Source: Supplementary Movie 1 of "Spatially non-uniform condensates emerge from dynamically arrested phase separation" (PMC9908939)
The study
The authors ask how biomolecular condensates come to have internal compartments poor in the biopolymers that make up the condensate. Their main model is a cell-free mixture of single-stranded Poly-rA RNA and PEG (about 20 kDa), which condense together in a salt buffer and change composition with temperature. They image condensates by confocal microscopy while controlling the temperature with a heating and cooling stage.

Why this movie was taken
It follows one condensate with trapped droplets inside it, after it was cooled to 35 °C and while it is held there. No cells are present. Green is Poly-rA, labelled with a fluorescent nucleic acid dye (BactoView); brighter means more Poly-rA. The dark round areas inside the bright condensate are the trapped droplets; the darker area around it is the surrounding dilute phase. Single panel, confocal view. The printed clock is in minutes:seconds and runs from 00:00 to 05:42 over 200 frames, about 1.7 s apart if evenly spaced. Printed scale bar 50 µm.

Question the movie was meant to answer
What, if anything, happens over time to the trapped droplets, and to the condensate that holds them, during incubation at constant temperature?

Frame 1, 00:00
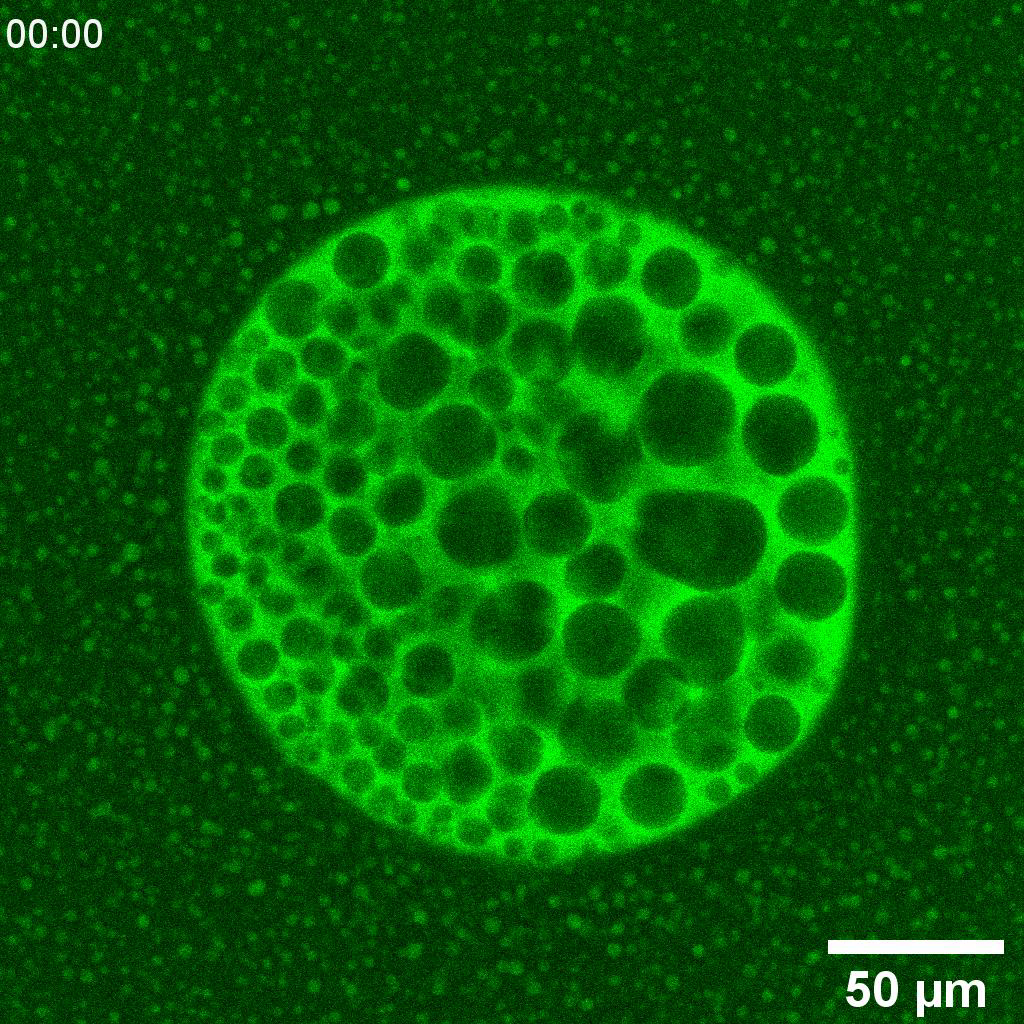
This is a cell-free, two-phase liquid. Poly-rA and PEG have demixed with solvent into an RNA-rich condensate and a surrounding RNA-poor dilute phase, and the condensate, about 190 µm across, itself holds dozens of RNA-poor droplets. Because the composition of each phase depends on temperature, cooling can leave a condensate this large out of balance. Poly-rA and PEG diffuse too slowly to re-equilibrate across its full width, so dilute liquid probably separated out inside it. The fine Poly-rA-rich specks in the surroundings, a few µm across, may be the mirror event: new condensates formed as the dilute phase also became supersaturated.

The system is already well past nucleation. Trapped droplets range from a few µm to nearly 40 µm, with many small ones crowded along one flank and larger ones in the interior and toward the opposite side. Most are round, as expected when interfacial tension acts between two liquids. The largest is elongated and flattened, which suggests a recent merger still relaxing or squeezing by neighbours; one frame cannot decide. Intermediate signal inside some droplets could be out-of-focus condensate above or below them.

Held at 35 °C, the droplets might stay arrested, coarsen by fusion or Ostwald ripening, dissolve, or escape through the condensate's outer boundary.

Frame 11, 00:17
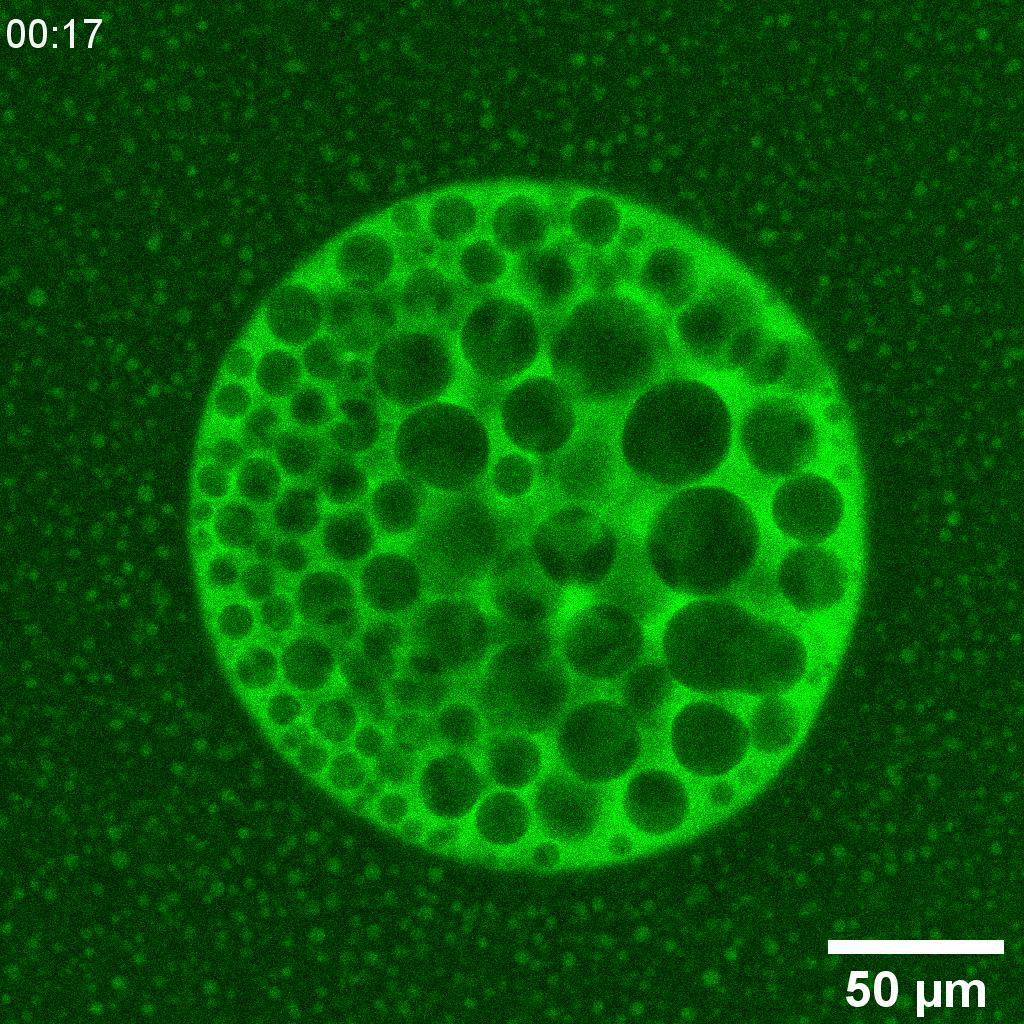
The trapped droplets are coarsening by coalescence, so they are not arrested. Two RNA-poor droplets near the centre joined through a neck by about 00:05, were a single oval by 00:08 and nearly round by 00:12. By 00:17 a large droplet has fused with its neighbour toward the condensate's edge, and the pair is still pear-shaped. Interfacial tension drives this by reducing boundary area, while viscous flow, probably mainly in the Poly-rA-rich phase, sets the pace of seconds.

The elongated largest droplet has rounded to about 31 µm across, which supports the recent-merger reading over sustained squeezing by neighbours.

Other droplets sharpen or fade without visible contact, most likely because they move through the focal plane; disappearance alone is therefore not evidence of dissolution. Buoyancy or fusion-driven flow could move them and bring new pairs together. The crowded flank keeps many small droplets, and no droplet visibly opens into the outer dilute phase. The condensate's cross-section is about 2% wider, too little in one plane to establish swelling.

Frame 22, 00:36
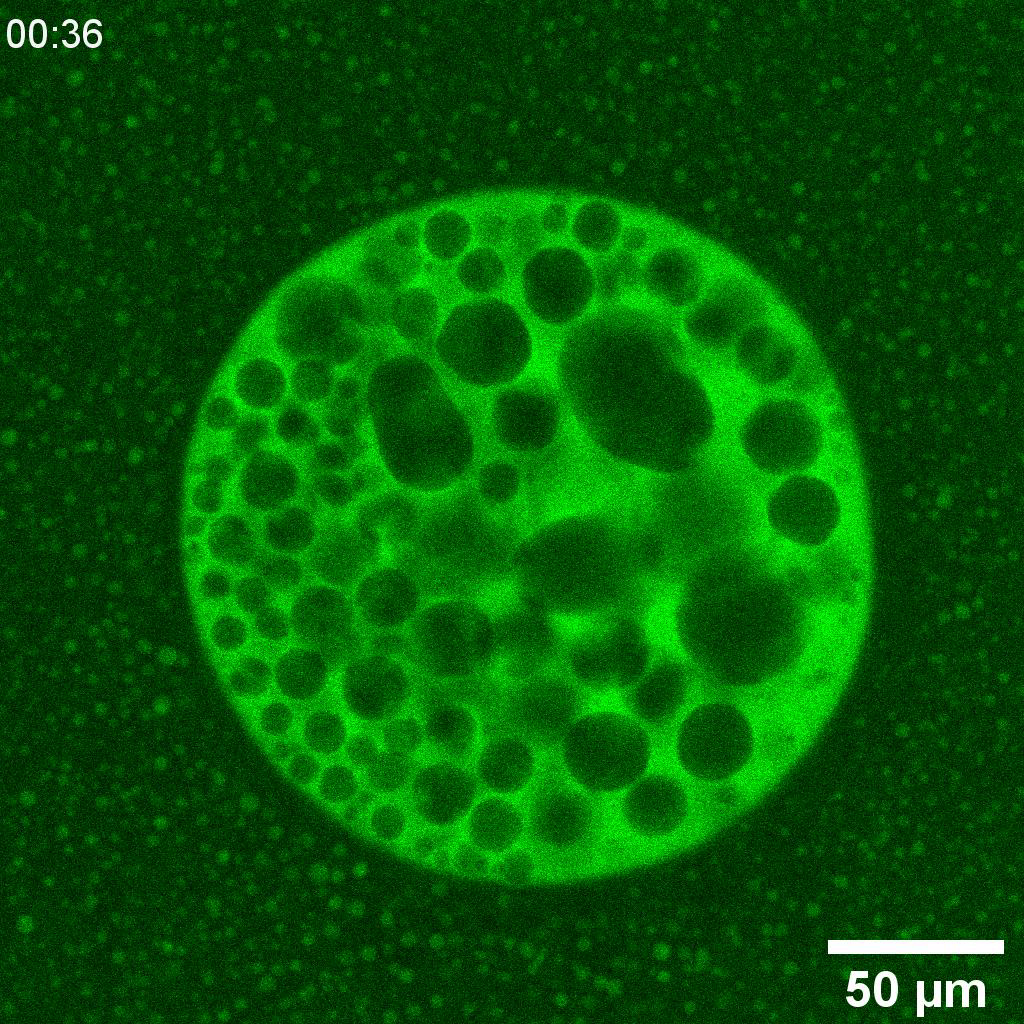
Coalescence is spreading through the interior, concentrating the trapped RNA-poor liquid into fewer, larger droplets. The pear-shaped pair was nearly round by 00:24. Other fusions followed, including one above the centre that rounded by 00:27. Between 00:32 and 00:36 two of the largest droplets joined into a body about 55 µm long, while a pair on the crowded side became a still-waisted oval. Relaxation within seconds shows that both phases still flow readily. Each merger probably stirs the Poly-rA-rich liquid and pushes other droplets together.

Another large droplet blurred and left the plane by 00:32 without a visible merger here, so it probably moved in depth or fused out of plane. A droplet-poor, Poly-rA-rich zone is opening along the flank with larger droplets. Escape above or below the plane could contribute, but none is visible. The condensate widened another 2% or so with almost no change in height and has slightly flattened shoulders, which fits deformation by internal flow better than uniform swelling.

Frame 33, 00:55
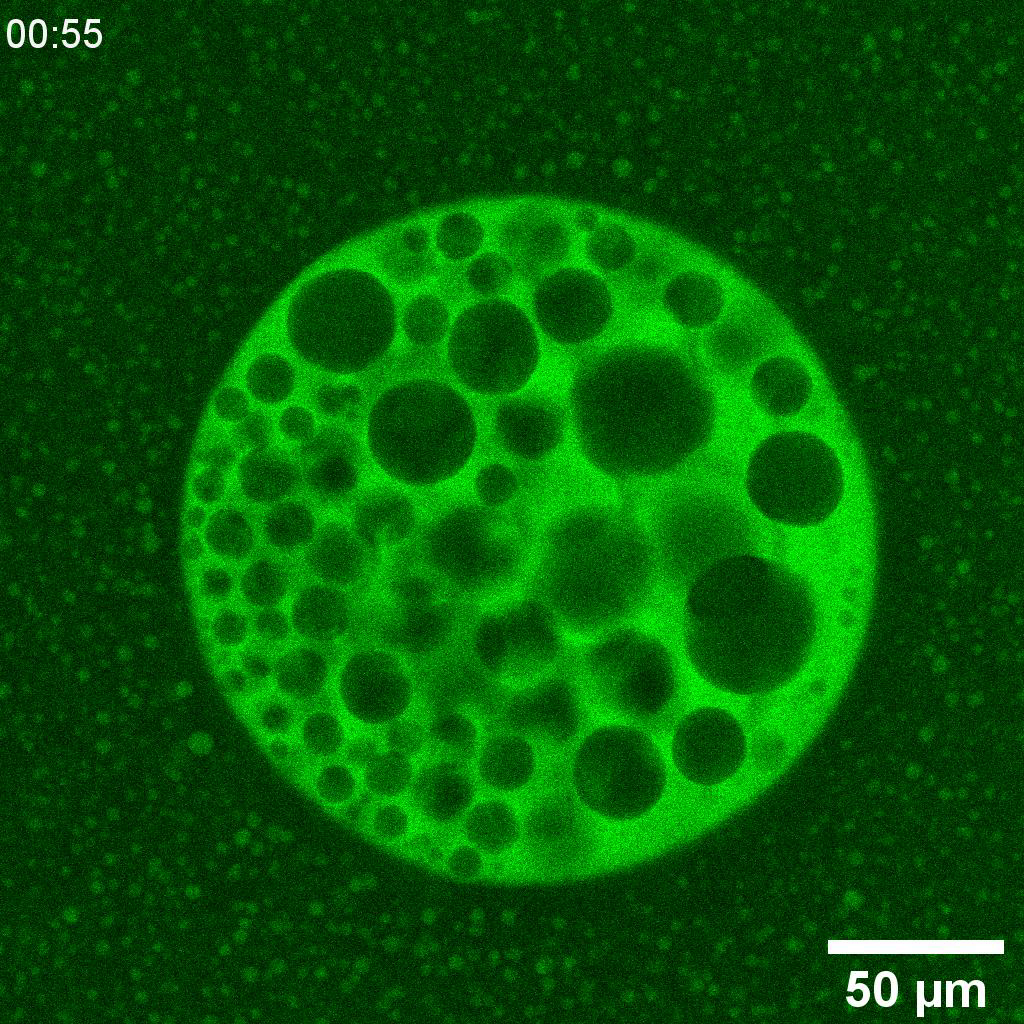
The condensate now loses trapped liquid at its margin as well as coarsening inside. A droplet about 9 µm across, resting against the lower edge at 00:39, was gone by 00:41, leaving a small notch open to the dilute phase that had closed by 00:43. The thin Poly-rA-rich film between droplet and surroundings probably drained and ruptured, so escape is fusion with the outside. At 00:44 a faint small droplet beside the lower-right margin vanished as the edge above it dented by about 3 µm and the neighbouring droplet was briefly drawn to a point; rupture slightly out of plane is the likeliest cause, and the dent relaxed within a few seconds.

Internal fusion continues. The 55 µm body and the waisted oval had drawn up into near-round droplets about 39 and 31 µm across by 00:43 to 00:48. Two droplets near the lower edge became an oval by 00:43 and rounded by 00:48. On the side opposite the small-droplet crowd, a pair touching at 00:44 shared one waisted outline by 00:48 and was nearly round by 00:55, at about 27 µm, close to what adding their volumes predicts.

A blurred droplet near the upper flank sharpened into an oval and rounded between 00:48 and 00:55, probably after fusing with a partner out of plane. The condensate's size barely changed.

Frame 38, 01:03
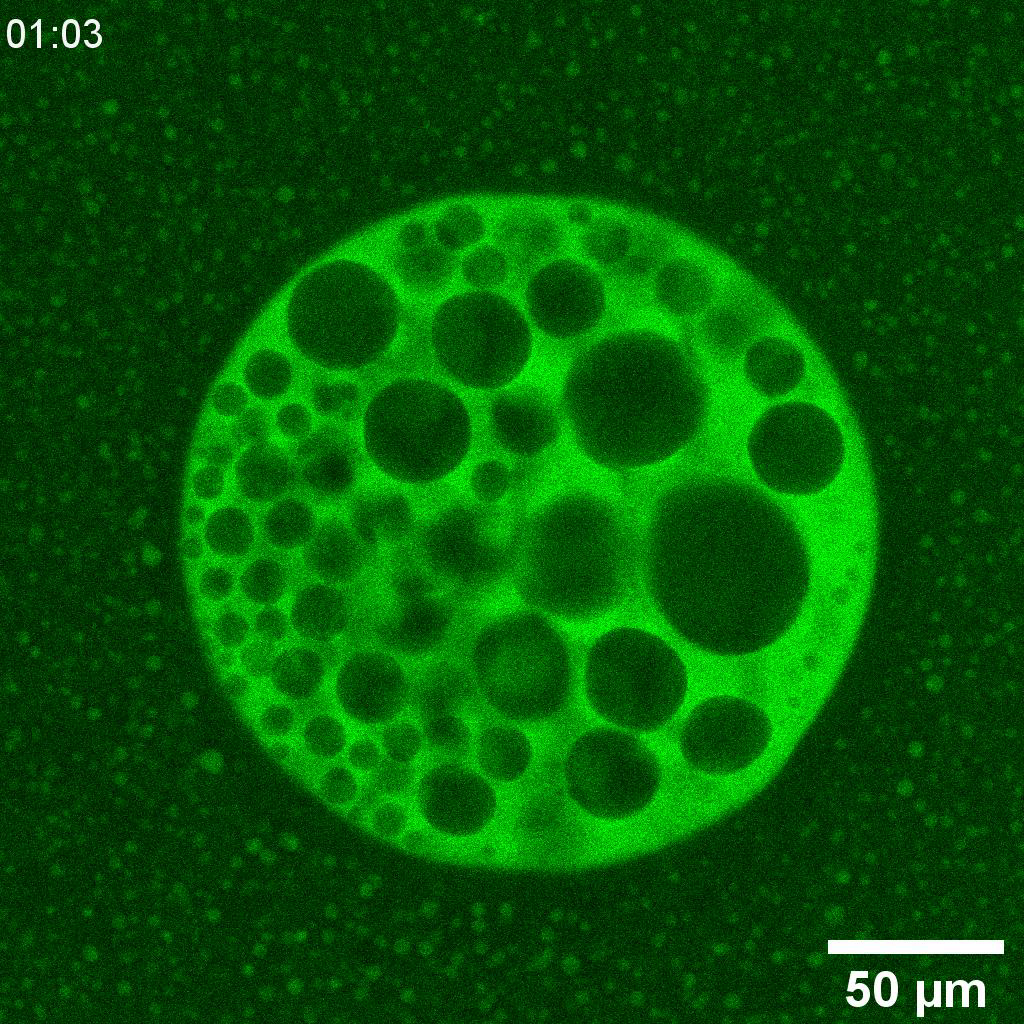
Coalescence has now produced the largest trapped droplet so far, and it recruited RNA-poor liquid from outside the focal plane. A sharp droplet about 38 µm across, beside the droplet-poor zone, joined a blurred neighbour by 00:56. The resulting egg shape drew up to about 45 by 52 µm by 01:03. That is more volume than the neighbour's blurred outline suggested, so its widest part probably lay above or below the plane.

Other fusions ran in parallel: a large droplet below the upper margin absorbed a smaller one at 01:00 to 01:01, two near the lower edge merged by 01:00, and a lower-right pair joined at 01:01 and is still oval.

Droplets outside the main merger shifted several µm toward the upper margin, while the small-droplet crowd barely moved, consistent with fusion driving local flow in the Poly-rA-rich liquid. The condensate's margin flattened beside the lower-right fusion. One small droplet touching the lower margin vanished by 00:58; like the earlier one lost from this edge it may have escaped, but no opening was caught and fusion remains possible.

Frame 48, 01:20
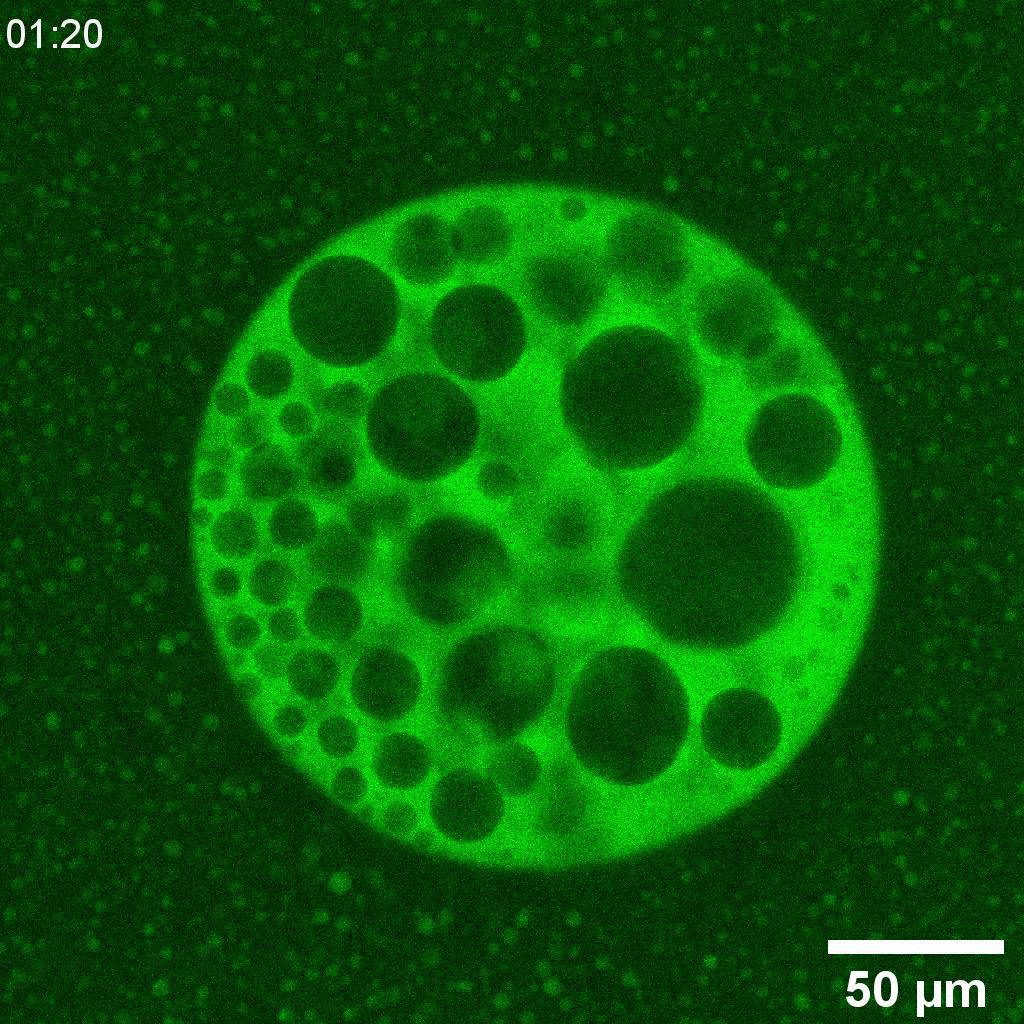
Coalescence continues to concentrate the RNA-poor liquid into a few large trapped droplets. Below the largest, two droplets about 28 and 27 µm across joined between 01:12 and 01:15, and by 01:20 the pair is a slightly oval 35 by 40 µm body. The earlier lower-right oval was round by 01:07.

Left of centre, blurred droplets had merged by 01:07 around a Poly-rA-rich patch that faded by 01:15, probably condensate caught between the partners and then drained or retracted. The droplet beneath also took in a neighbour by 01:15; its uneven signal suggests condensate overlapping in depth.

The blurred central droplet split into two fading lobes at 01:17 to 01:20. The largest droplet beside it reached about 52 by 48 µm, but it had been widening slightly since 01:03, and its gain matches only about half of the central droplet's apparent volume. Movement in depth is therefore at least as likely as emptying into that neighbour.

At the upper margin, a blurred droplet shrank and faded between 01:01 and 01:06 while the edge above it flattened and then recovered, so it may have burst outward just above or below the plane. The condensate otherwise became slightly rounder. The small-droplet crowd largely persists, and no opening is visible in the plane.

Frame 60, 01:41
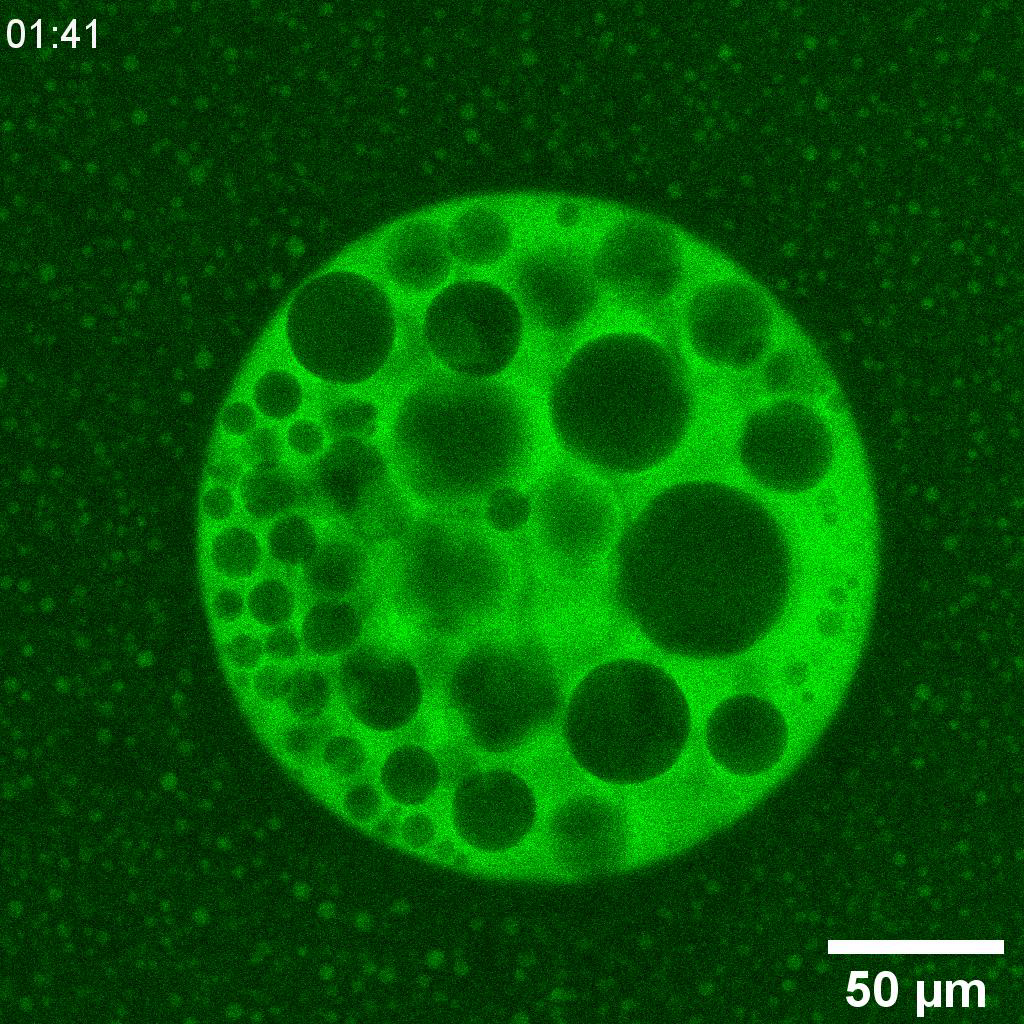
Coalescence continues at 35 °C, but much of it now involves trapped droplets outside the focal plane. One fusion is visible directly: near the lower margin, two droplets about 21 and 15 µm across had joined by 01:24 and rounded to about 24 µm, conserving their combined RNA-poor volume. The earlier 35 by 40 µm body has rounded to about 35 µm.

Left of centre, a sharp 32 µm droplet abruptly became a larger, soft-edged oval between 01:31 and 01:34, then rounded to about 39 µm. It probably fused with a hidden partner that drew its widest part out of plane. The droplet beneath it only blurred from 01:27, consistent with movement in depth.

A blurred droplet again occupies the centre while the largest droplet has kept its size, which favours movement in depth over emptying as the reason the central droplet faded.

Relative to the slightly drifting condensate, its droplets, including the small-droplet crowd, turned together by roughly 2°, suggesting slow bulk rotation. No droplet visibly opens outside.

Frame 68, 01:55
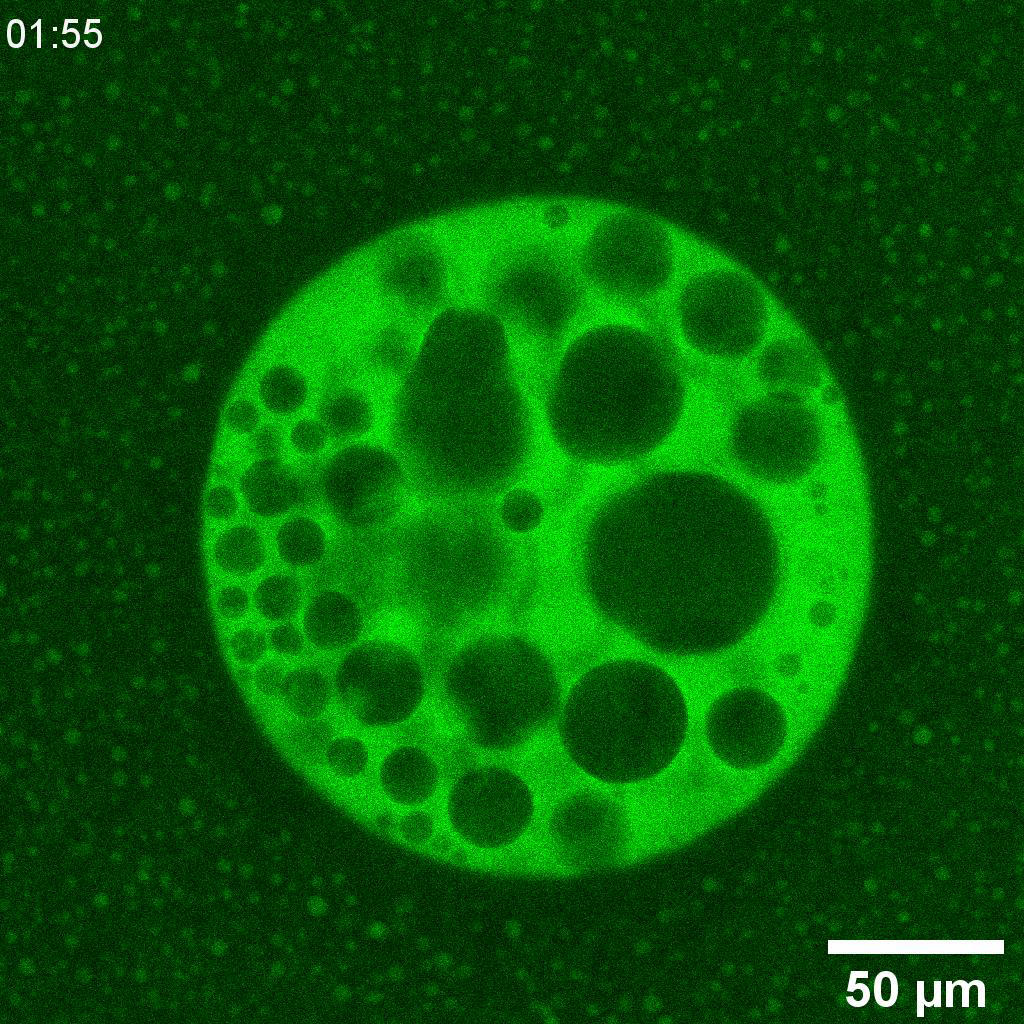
The condensate now expels much larger trapped droplets. One about 31 µm across beside the upper margin, on the small-droplet side, was closed at 01:43 and open to the outer dilute phase by 01:46. The thin Poly-rA-rich film between them probably drained and ruptured. Interfacial tension then pulled the cavity flat, leaving a shallow dent at 01:48 and a smooth margin by 01:53. In the frame of the burst a 10 µm droplet at the lower margin of the crowd also vanished under a flattened edge, and nearby at 01:51 a droplet about 18 µm across opened to the outside as a shallow bay that closed within two seconds. Escape is thus coalescence with the surroundings, and one rupture may jolt others. In DNA droplets, dilute vacuoles likewise pop when they reach the interface [PMC10275875].

Internal fusion continues. The 28 µm droplet joined the soft-edged 39 µm one between 01:53 and 01:55 and is still pear-shaped. From 01:50 the largest droplet extended a tongue into the blurred central droplet, absorbed it and reached about 55 by 52 µm, so this is fusion and not movement in depth.

The condensate's cross-section shrank 1–2%, more than these losses predict, so unseen escapes or a shifted plane may contribute.

